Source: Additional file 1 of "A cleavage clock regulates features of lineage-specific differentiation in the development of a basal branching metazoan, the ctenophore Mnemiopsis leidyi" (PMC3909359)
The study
The authors treat early embryos of this comb jelly with drugs that block cytokinesis, DNA synthesis, transcription or translation, and trace cell lineages with dye, to ask how the early cleavage program relates to the formation of two cell types, comb cells and light-producing photocytes.

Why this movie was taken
It is the untreated reference for the drug experiments. One living embryo is filmed by DIC (transmitted light, greyscale) in a single panel, with no fluorescent marker. The caption says it begins with a zygote and runs until 12 h post fertilization, with the aboral side up; the same animal is shown in a figure as stills up to 9 h. The methods give three images per minute for normal development. Fertilization occurs at spawning, taken as 0 h. Development was described at room temperature. No clock or scale bar is visible in the two frames checked, and the scale is not stated.

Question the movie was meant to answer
How do the shape and cellular organization of an untreated embryo change over this period?

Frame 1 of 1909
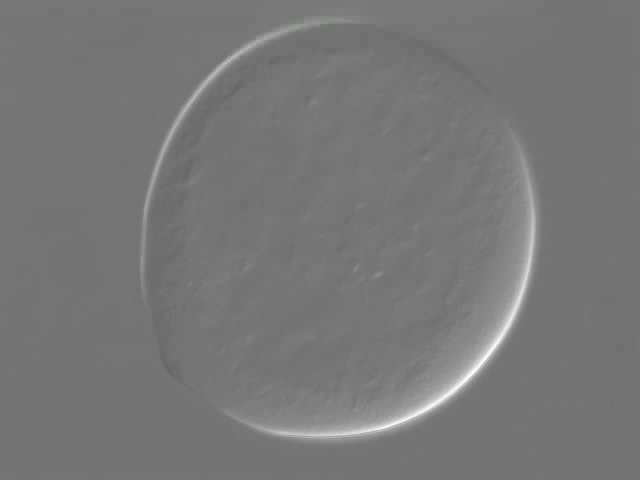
The system is a *Mnemiopsis* zygote, one large cell that will divide by a highly stereotyped program. In other work on ctenophore eggs, a thin, organelle-rich cortical ectoplasm surrounds a yolky endoplasm. The cleavage furrow starts at the future oral pole and cuts through to the opposite side. After three divisions, the embryo has eight macromeres of two kinds, E and M, which then bud small micromeres at the aboral pole. E-derived micromeres contribute comb cells, whose giant cilia form the swimming plates, whereas photocytes arise from the M lineage. The study asks how far these fates depend on the divisions themselves, DNA replication or new gene expression; this untreated embryo supplies the normal sequence and timing.

The zygote has not yet cleaved: its outline is continuous and slightly out of round, and no boundary between blastomeres crosses it. A smoother rim around a granular interior fits ectoplasm over yolk, although DIC edge shading could exaggerate the rim. The outline flattens and bends slightly on one side, which might be a local cortical deformation or an early furrow, but a single frame cannot decide. No nucleus or spindle can be identified, so the cell-cycle stage remains unknown.

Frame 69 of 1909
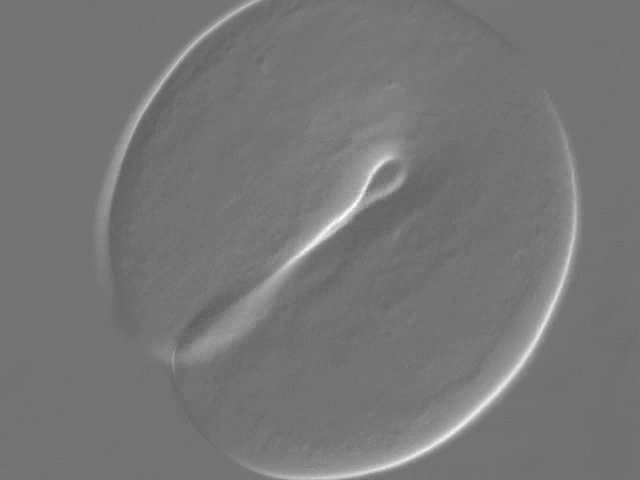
The zygote is now in first cleavage, and its furrow is unipolar: it cuts inward from one side, with no matching furrow opposite. The surface stayed largely unchanged for about half the interval, then indented on the flattened side. The tip has since advanced steadily through over half the cell, in roughly ten minutes if frames follow the stated rate. The earlier flattening therefore marked the furrow site, though visible ingression began later. From other ctenophore work, this side should be the future oral pole.

Behind a rounded, open tip, the daughter surfaces lie close together. Actomyosin at the advancing edge probably pulls the cortex inward while new membrane supplies the growing walls; neither is labelled here. The far side remains uncut, so the two blastomeres probably still share cytoplasm. The cell also looks broader, perhaps from flattening as it divides, but a change in focus or height could contribute.

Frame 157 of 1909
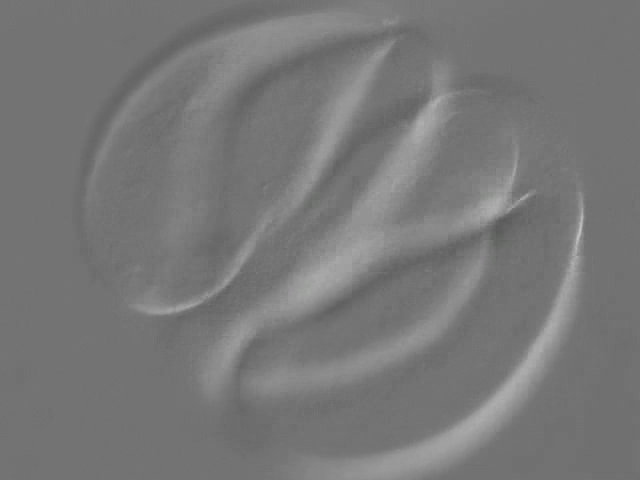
The embryo has finished first cleavage and gone through a second round. The unipolar furrow cut through the remaining cytoplasm within about five minutes, if the stated rate applies, leaving two similar-sized blastomeres with a notch at the far, presumed aboral, end. The pair then pressed together and changed little for roughly ten minutes, probably while nuclei replicated DNA and built new spindles, neither of which is visible.

Renewed cortical activity began at the presumed oral end, where the blastomeres reshaped and a wide gap opened inward between them. New clefts then spread through both halves, leaving elongated lobes now. This fits second-cleavage furrows starting near the same pole, with contractile cortex again probably driving ingression, as in other ctenophores. Four blastomeres are the likely result, but overlapping, out-of-focus surfaces and probable rolling of the embryo prevent a firm count, and early third cleavage cannot be excluded. E and M identities cannot yet be assigned.

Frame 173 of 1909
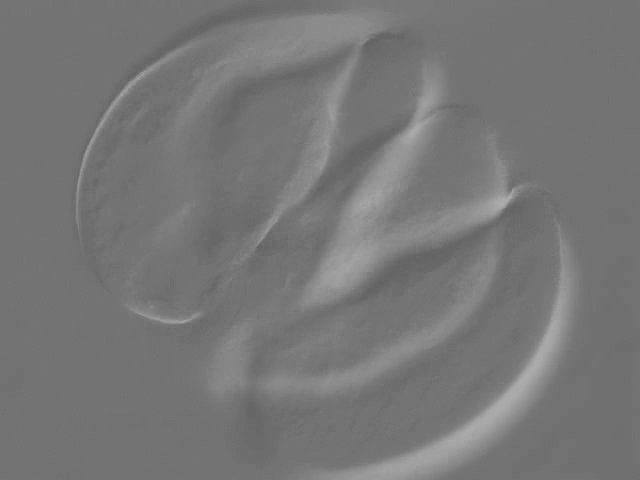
The embryo seems to be between furrowing episodes, with its blastomeres settling against one another. No new cleft opens during roughly five minutes at the stated rate. The lobes persist, but their ends become more rounded, and the notch between two neighbours at one end sharpens early and then holds. The narrow lobe beside it shortens slightly, while the inner margin of the large lobe across the central gap goes from a smooth curve to a bent one.

As furrow contraction ends, cortical tension probably rounds free surfaces while adhesion holds neighbours together, so cells trade length for contact; neither force is labelled here. Nuclei may meanwhile be preparing the next division, but none is identifiable. The distinct rounded ends support separate blastomeres better than transient surface folds, though overlapping cells still prevent a firm count of four. Granular texture emerges in the second half, along with shifts in edge sharpness, so some of the apparent reshaping may come from a focus change or slight rolling.

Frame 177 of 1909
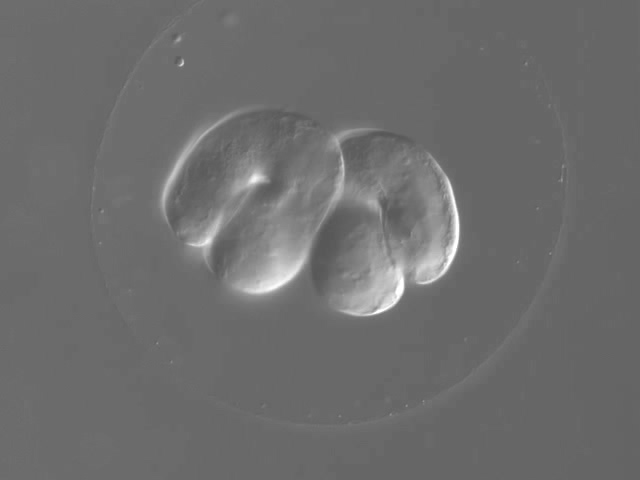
The embryo is partway through another round of unipolar cleavage. In each half, a furrow has cut deeply from one side, leaving two lobes joined by an uncut bridge on the opposite, presumably aboral, side. One furrow ends in an open, rounded tip; behind the other's tip the new walls lie closely apposed. The filming restarts at lower magnification here, so the new arrangement is not a four-frame change and the elapsed time is unknown. After the switch the furrows barely move.

The inner lobes look broader than the outer ones. This could be third cleavage seen from the side, with four more lobes hidden behind and the outer ones becoming E, the inner M; unfinished second cleavage is the alternative. If it is second cleavage, the previous note called the lobes separate blastomeres too early.

A clear rim outside a granular margin supports ectoplasm over yolk. The embryo now appears inside its thin envelope, probably the vitelline envelope, with ample room to deform as it divides.

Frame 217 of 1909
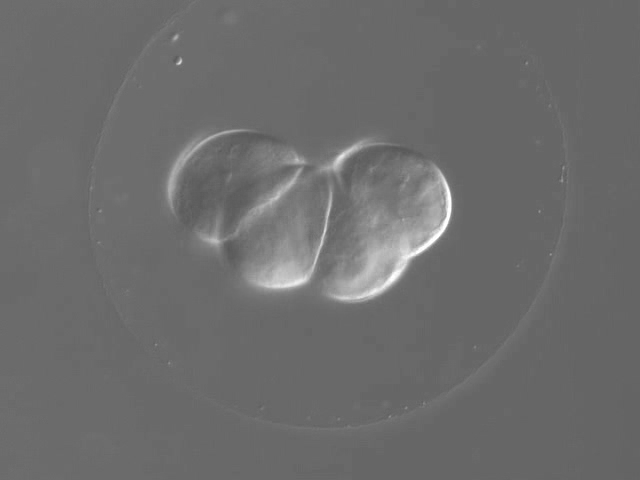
The embryo finishes the cut in one half and then packs its blastomeres together. On the left, the furrow crosses the remaining bridge within about four minutes at the stated rate. The membrane near its end folds briefly, probably as surplus surface around the closing furrow, and an indentation on the presumed aboral side now marks where the bridge was. Over the next nine minutes or so the fold disappears, and the inner cells flatten against each other along a nearly straight interface. Cortical relaxation and growing cell-cell adhesion would explain this between cleavages, though neither is labelled.

In the other half the internal boundary fades early, and the notch at its presumed oral end becomes shallower. Tilting of the interface or rolling of the embryo could hide a completed division, so neither separation nor furrow regression can be claimed there. A second outline beside the outer left cell hints at a blastomere behind, favouring third cleavage, but a defocused edge could look similar; E and M identities remain provisional.

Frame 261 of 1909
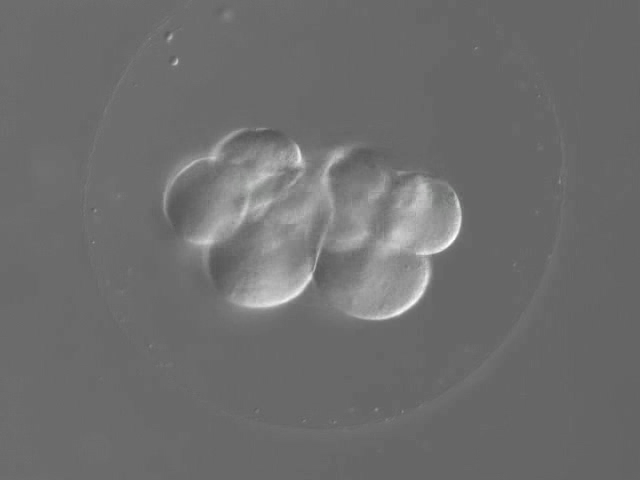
After about ten quiet minutes at the stated rate, the blastomeres enter another round of cleavage and reshape within roughly five. Before that, the boundary in the right half reappears as a line branching from the central interface, suggesting its division had finished but was hidden. The outer left cell then bulges into an upper and a lower lobe, while a cleft opens in the flank of the outer right cell and an upper, inner part separates from an outer one; at least six rounded lobes are now visible.

This is probably fourth cleavage, the start of micromere formation. The embryo entered it as an arc of four cells with roughly parallel boundaries, the E-M-M-E row that third cleavage leaves in side view; the two furrows of a second cleavage should share one plane and would hardly appear side by side. The outer cells are therefore provisionally E and the inner ones M. The new upper lobes lie on the presumed aboral side, where first micromeres form in other ctenophores, and the left one is somewhat smaller than the cell below it. The near-simultaneous onset in both halves suggests a shared cell-cycle rhythm, with cortical contraction probably rounding the cells. Overlap prevents a count or proof that every furrow is complete.

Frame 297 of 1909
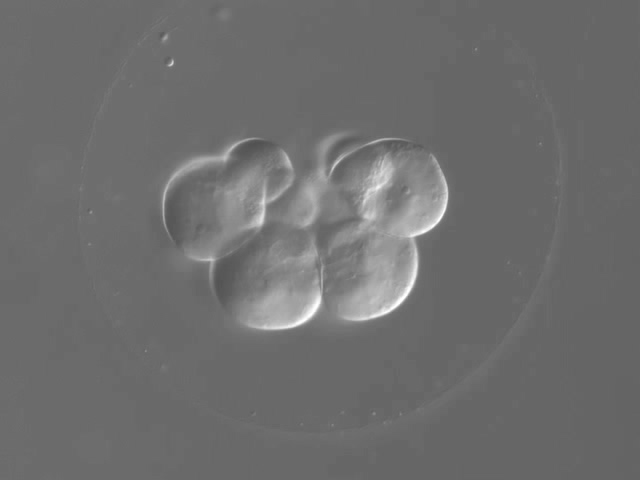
The embryo probably completes its first micromere division and enters the pause before the next round. Over the first six minutes or so at the stated rate, its cells round up and swing apart on the presumed aboral side. The outer, provisional E macromeres of the two halves separate across a widening central gap, while the inner, provisional M pair stay pressed along a nearly straight interface. The arrangement then barely changes for another six minutes, so the reshaping belongs to a division episode rather than continuous drift.

Four large cells keep the arc they formed before this round. The upper left cell has settled at about two-thirds of the diameter of the large cell beside it, or roughly a third of its volume, so this division was unequal and the small cell is probably an E-derived micromere. A rounded outline deep in the gap and a defocused cell behind the right macromere are probably further micromeres or cells of a second row, but sixteen cells cannot be counted. Rough, pleated zones inside the right-hand cells probably mark surplus membrane left by furrowing or overlapping contact surfaces; sharper focus also makes them easier to see.

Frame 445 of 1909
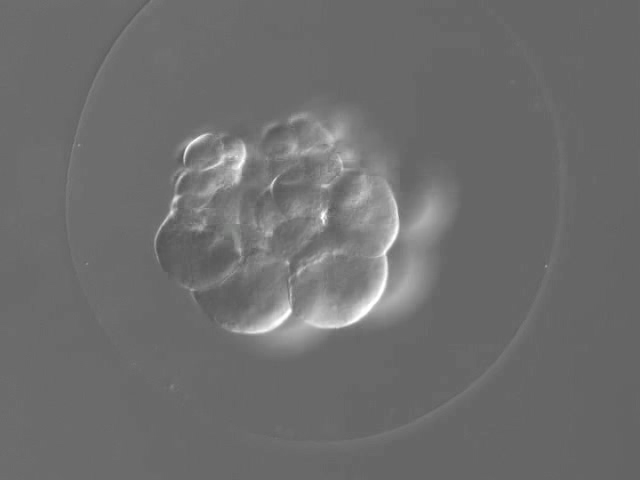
The embryo carries on with unequal cleavage: its micromeres multiply while the macromeres give off more small daughters and keep most of the volume themselves. About eight minutes in, at the stated rate, a change of focus brings a second, offset row of four large cells into view as the first row blurs. The embryo therefore has eight macromeres in two rows, with smaller cells above them, as expected once third cleavage and a first micromere division are over. About 16 minutes in, the upper micromeres each split into two. Some five minutes later small cells, under half the macromere diameter, pinch off from the aboral ends of the inner macromeres into the central gap. The cells then flatten and pack together through a pause. In the last seven minutes or so the upper micromeres divide again, and the right macromere lengthens soon after, so another bud may be starting there.

In both rounds the micromeres start a few minutes before the macromeres, so the two populations already cycle slightly out of step. Spindles displaced toward the cortex probably place the budding furrows off-centre; in other ctenophore work, micromeres inherit much of the ectoplasm while macromeres retain yolk. Overlap prevents a micromere count, but their crowding within the upper, central gap marks this region as aboral.

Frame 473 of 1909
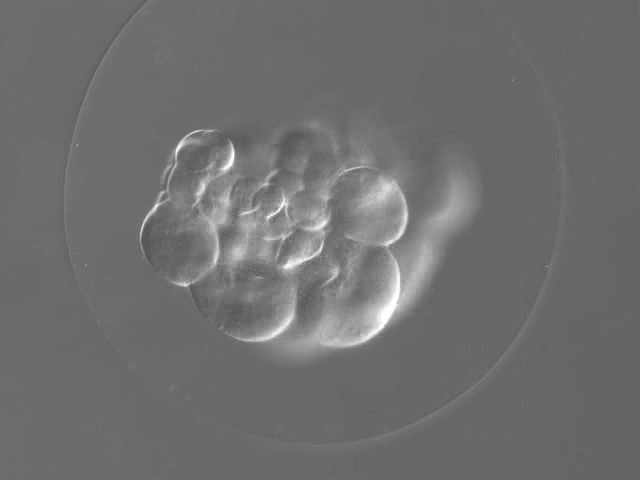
The embryo enters another cleavage round, in which its central micromeres probably divide while its macromeres round up and may bud again. For about five minutes at the stated rate, the cells stay packed with flat contacts. Within the next two minutes or so, the broad central cells give way to smaller, rounded ones with sharp boundaries, and these keep reshaping to the end. Such rapid rounding fits rising cortical tension at division, though focus also sharpens here and cells coming into view could inflate the apparent number.

The macromeres follow: the lower pair lose their straight shared interface over the last few minutes and bulge apart. The right one extends inward, with a short pleat near the micromeres. That pleat may be a furrow cutting off another micromere, but no separate daughter is visible yet. The small cells now lie within an arc of large ones, strengthening the reading of this central region as aboral. Cells at the upper edge blur, so neither a count nor an E or M assignment is possible.

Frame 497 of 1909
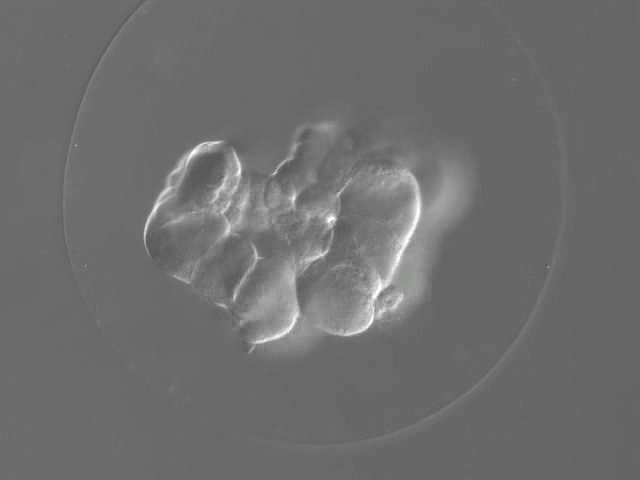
The embryo's two lower macromeres divide into large daughters, probably close to equal, over the first four to five minutes at the stated rate, instead of budding small cells. In each, a pleat near the micromeres gives way to a boundary running toward the outer edge. That pleat was therefore probably part of this cut, not a micromere forming as I suggested. In other ctenophore work, macromeres divide more equally after micromere production; this looks like that switch, and the two cells hold the inner, provisional M positions of their row.

The new cells then press together. On the right, one daughter and the neighbouring macromere come to share a smooth outer contour as their boundary fades. Both cuts end in ruffled membrane at the outer edge, and one carries a small protruding tuft, more likely surplus furrow membrane than a new cell. Outward furrow travel would explain this placement.

The central micromeres lose their rounded outlines and pack into a rough-textured cluster, consistent with adhesion after division, although changing focus prevents a count.

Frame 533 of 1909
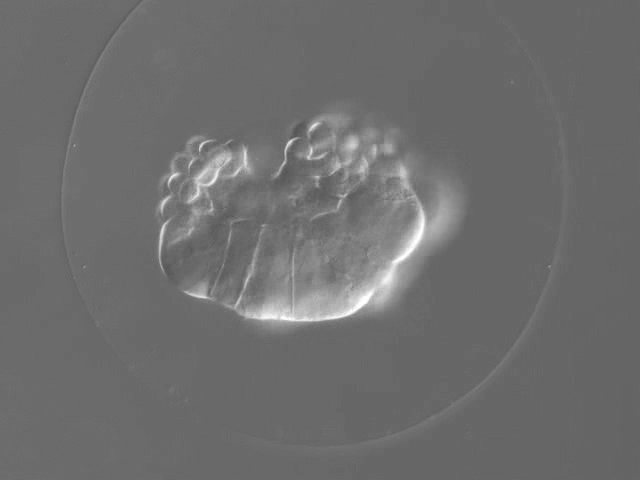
The embryo compacts its macromeres, then its micromeres start another division round on their own. Over the first eight minutes or so at the stated rate, the notch between the two central lower macromeres closes, and their walls straighten into nearly parallel columns under one smooth outer contour. Adhesion spreading over relaxing cortex would do this after division. The outer tuft and ruffles flatten away by mid-interval, supporting surplus furrow membrane over a new cell.

In the last four minutes or so, small round cells emerge along the upper margin on both sides of the central gap while the macromeres stay flat, so the micromeres again lead the cycle. Probably mitotic rounding exposes micromeres previously packed under a common outline, and division adds more; a focus shift may inflate the number. The micromeres' position places the aboral side along the upper margin, seen obliquely, with macromeres extending orally below.

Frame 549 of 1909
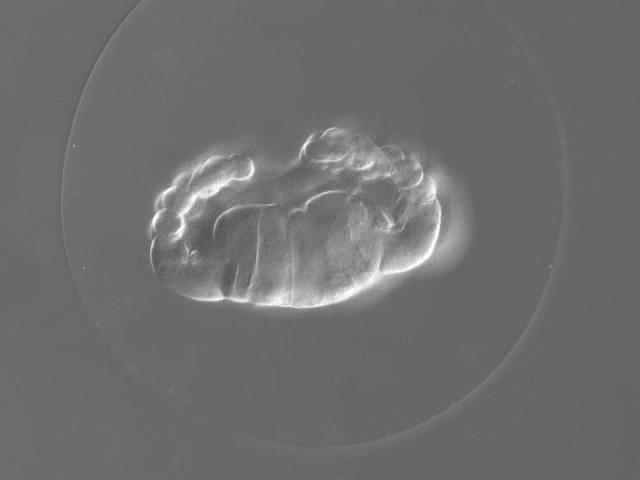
The micromeres finish their division round and settle into a layer, while the macromeres begin to reshape. Over about five minutes at the stated rate, the separate round cells on the left flatten into a continuous strip with a smooth end. Those on the right sink into a low band reaching down the outer flank. Renewed adhesion after mitotic rounding probably draws them together. The two bands still flank an open centre, as a ring of micromeres on the aboral face would when seen obliquely.

Beneath them, the macromeres' aboral ends swell from flat tops into domes, mostly in the second half, suggesting rising cortical tension. Rough pleats appear in the outermost large cell on each side, and on the right a boundary now runs inward from the outer notch. Pleats preceded the earlier macromere cuts, so a new division is likely, though this boundary could be an existing contact brought into view. The embryo also looks lower and wider, so slight tilting may contribute to the doming and the exposed layer.

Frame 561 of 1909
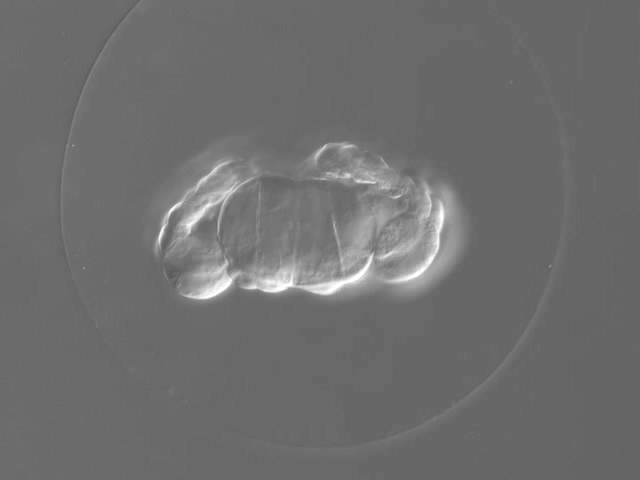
The macromeres go through a shape change that probably includes division, while the micromeres pack into compact layers. Within the first minute or so at the stated rate, an oblique boundary appears in the right central macromere where its rough pleats lay, and it persists. This supports the predicted division, although such sudden appearance could also mean that tilting brought an existing wall into view. The pleat in the outer left cell instead fades without a clear boundary, so pleats alone do not prove a cut.

Over the next three minutes, the outer cells round away from the central block, deepening the notches between them, as rising cortical tension would do. The block's aboral domes level out while its presumed oral margin becomes scalloped. These shallow bulges may be individual macromere ends rounding up or the start of oral budding, known in other ctenophore work, but no separate daughter is visible.

The micromeres lose most of their individual outlines, probably through adhesion after division, though softer focus contributes.

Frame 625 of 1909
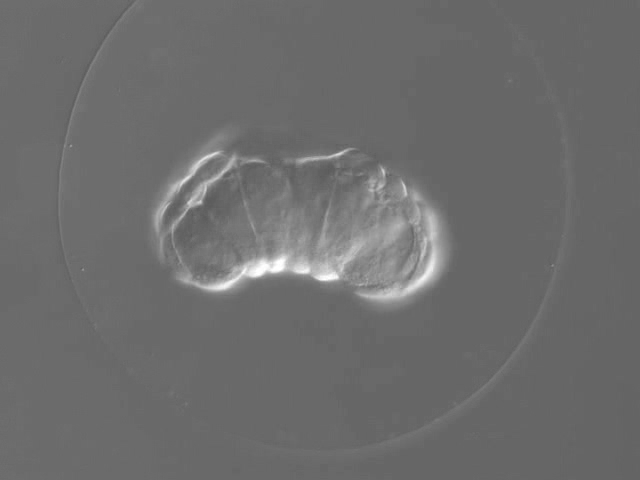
The embryo recompacts and bends into an arch: the macromeres narrow toward the presumed oral side and fan out aborally, while micromeres flatten over them. In about seven minutes at the stated rate, the outer macromeres press back against the central block, closing the deep notches. The oral margin then turns concave within the next few minutes and changes slowly afterward. Adhesion after division plus contraction of oral cortex could produce these wedges, perhaps preparing for gastrulation, though no cell has visibly moved inside.

The boundary in the right central macromere persists and lengthens, supporting a real wall. Rounded oral bulges become sharper and crowd together; they may be constricted macromere ends or nascent oral micromeres, since no walls clearly cut them off.

The right micromere mound sinks into a thin layer, whose edge approaches the left band across the aboral side. This could be early spreading, although tilt toward a side view would look similar. Near the end, small rounded cells reappear in both bands, probably another micromere division round.

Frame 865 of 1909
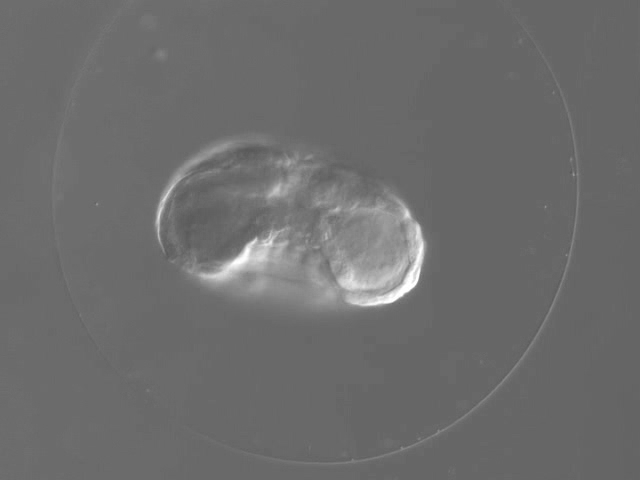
The embryo is probably gastrulating by epiboly: its micromeres spread as a sheet around the yolky macromeres. During the first 13 minutes or so at the stated rate, small rounded cells stud both flanks, consistent with the division round suspected earlier. By about 27 minutes they reach the presumed oral corners, and the layer then smooths into a thin coat. On the right it now curves beneath a large rounded macromere, so spreading looks more likely than the tilt I raised before. Division probably supplies cells while flattening and crawling extend the sheet; no label separates these contributions.

The central macromeres also reshape within the first ten minutes: their aboral ends dome and short clefts open partway along them, after which narrower, more numerous walls cross the block. Division is therefore more likely than squeezing alone. These walls thin out from about 40 minutes and are lost by about an hour. The concavity then deepens on the left, its edge turns ragged, and blurred tissue appears beyond it. This may be an oral opening folding inward, as in other ctenophores, but rolling could expose another part of the embryo, and internalised cells cannot be identified.

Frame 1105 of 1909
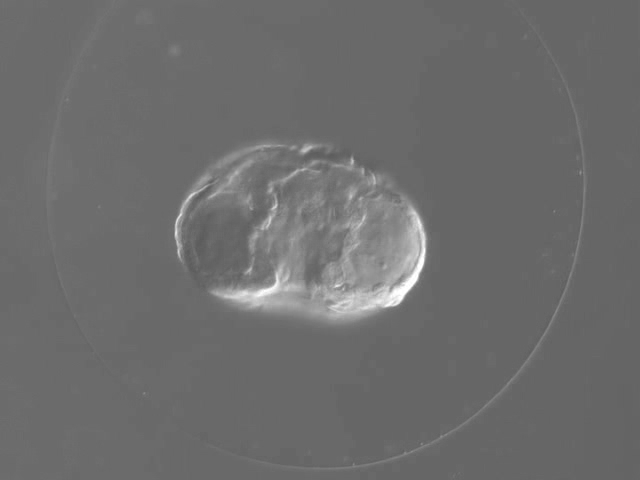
The embryo is probably finishing gastrulation and consolidating into a compact body, with yolky future endoderm in two lobes and smaller-celled tissue between them. Over about 80 minutes at the stated rate, its long, bent form shortens into a smooth oval and its presumed oral concavity nearly flattens. The blurred material in the concavity becomes a textured band between the lobes about halfway through, and then sharpens to show many small cell-like outlines.

Continued ectodermal spreading and contraction probably round the body, while oral cells may fold inward to begin the pharynx, as known in other ctenophore work. However, no lumen is visible, and rolling or refocusing could bring superficial cells into view over the lobes. The left ragged edge, which I read as a possible oral opening, now runs most of the way toward the aboral side, so it is more likely the boundary of a yolky lobe.

The aboral outline turns uneven late on, suggesting local ectodermal thickening or folding; no cilia or comb cells can be identified.

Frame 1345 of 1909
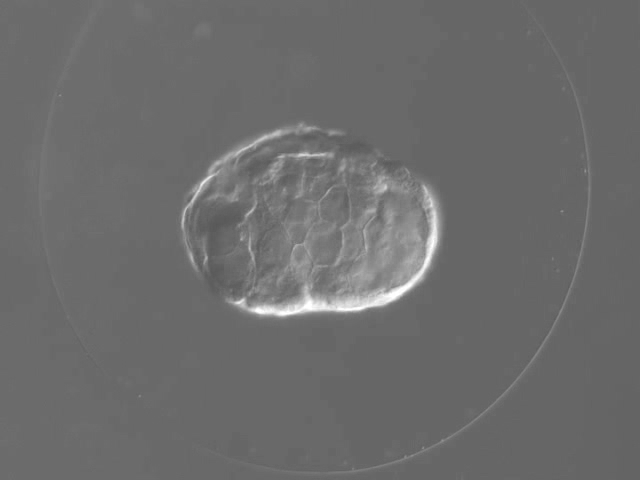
The embryo is probably reorganising its interior after gastrulation, with yolky cells packing into an epithelium-like mosaic while its oral side folds locally. Over about 80 minutes at the stated rate, the rough central band first shows scattered short walls, then rounded outlines, and finally polygonal cells meeting at three-way junctions. Adhesion under even tension would produce this packing, and division may add walls, though a shift of focus into a smooth plane could reveal existing ones. These cells are fairly large, so my description of the band as small-celled tissue now looks wrong; they may be endoderm seen through thin ectoderm. Walls also cross both side lobes, so each lobe is a cell group.

From about halfway, the blurred oral margin resolves into a firm edge with a persistent central notch, which may mark early pharynx infolding, although no lumen is visible. Aborally, tissue domes above a flat inner boundary, consistent with thickened ectoderm; no cilia, comb cells or photocytes can be identified.

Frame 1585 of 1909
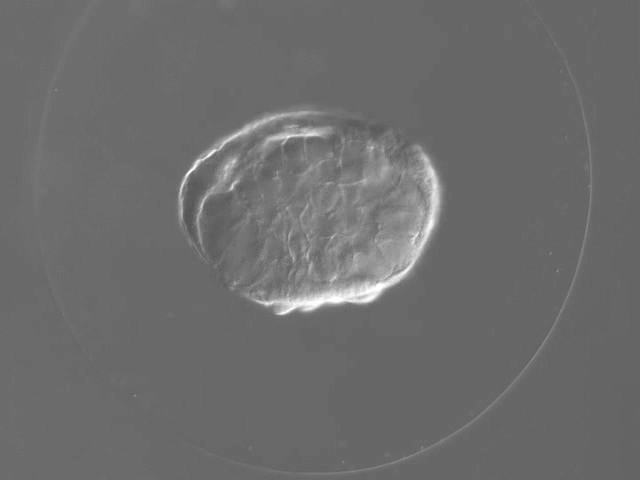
The embryo is probably building its pharynx while its ectoderm and yolky endoderm become more distinct layers. Over about 80 minutes at the stated rate, the oral notch becomes shallower and is gone by about two-thirds of the way through. Rough tissue above it then resolves into narrow, wavy walls running from the oral margin toward the centre. Oral cells folding inward and elongating would give this arrangement, as in other ctenophores, but no lumen is visible, and surface pleats could look similar. Small bulges along the oral edge start as one and become several, perhaps folding lips or loosely attached cells.

The central polygons give way to irregular outlines, so that mosaic was temporary or has left focus. In both side lobes, straight walls fan outward, suggesting wedge-shaped endodermal cells. The outer layer separates more clearly from this mass, especially aborally on the left, where a crescent widens; thickened ectoderm or a tissue space could explain it. No comb plates or ciliary beating can be identified.

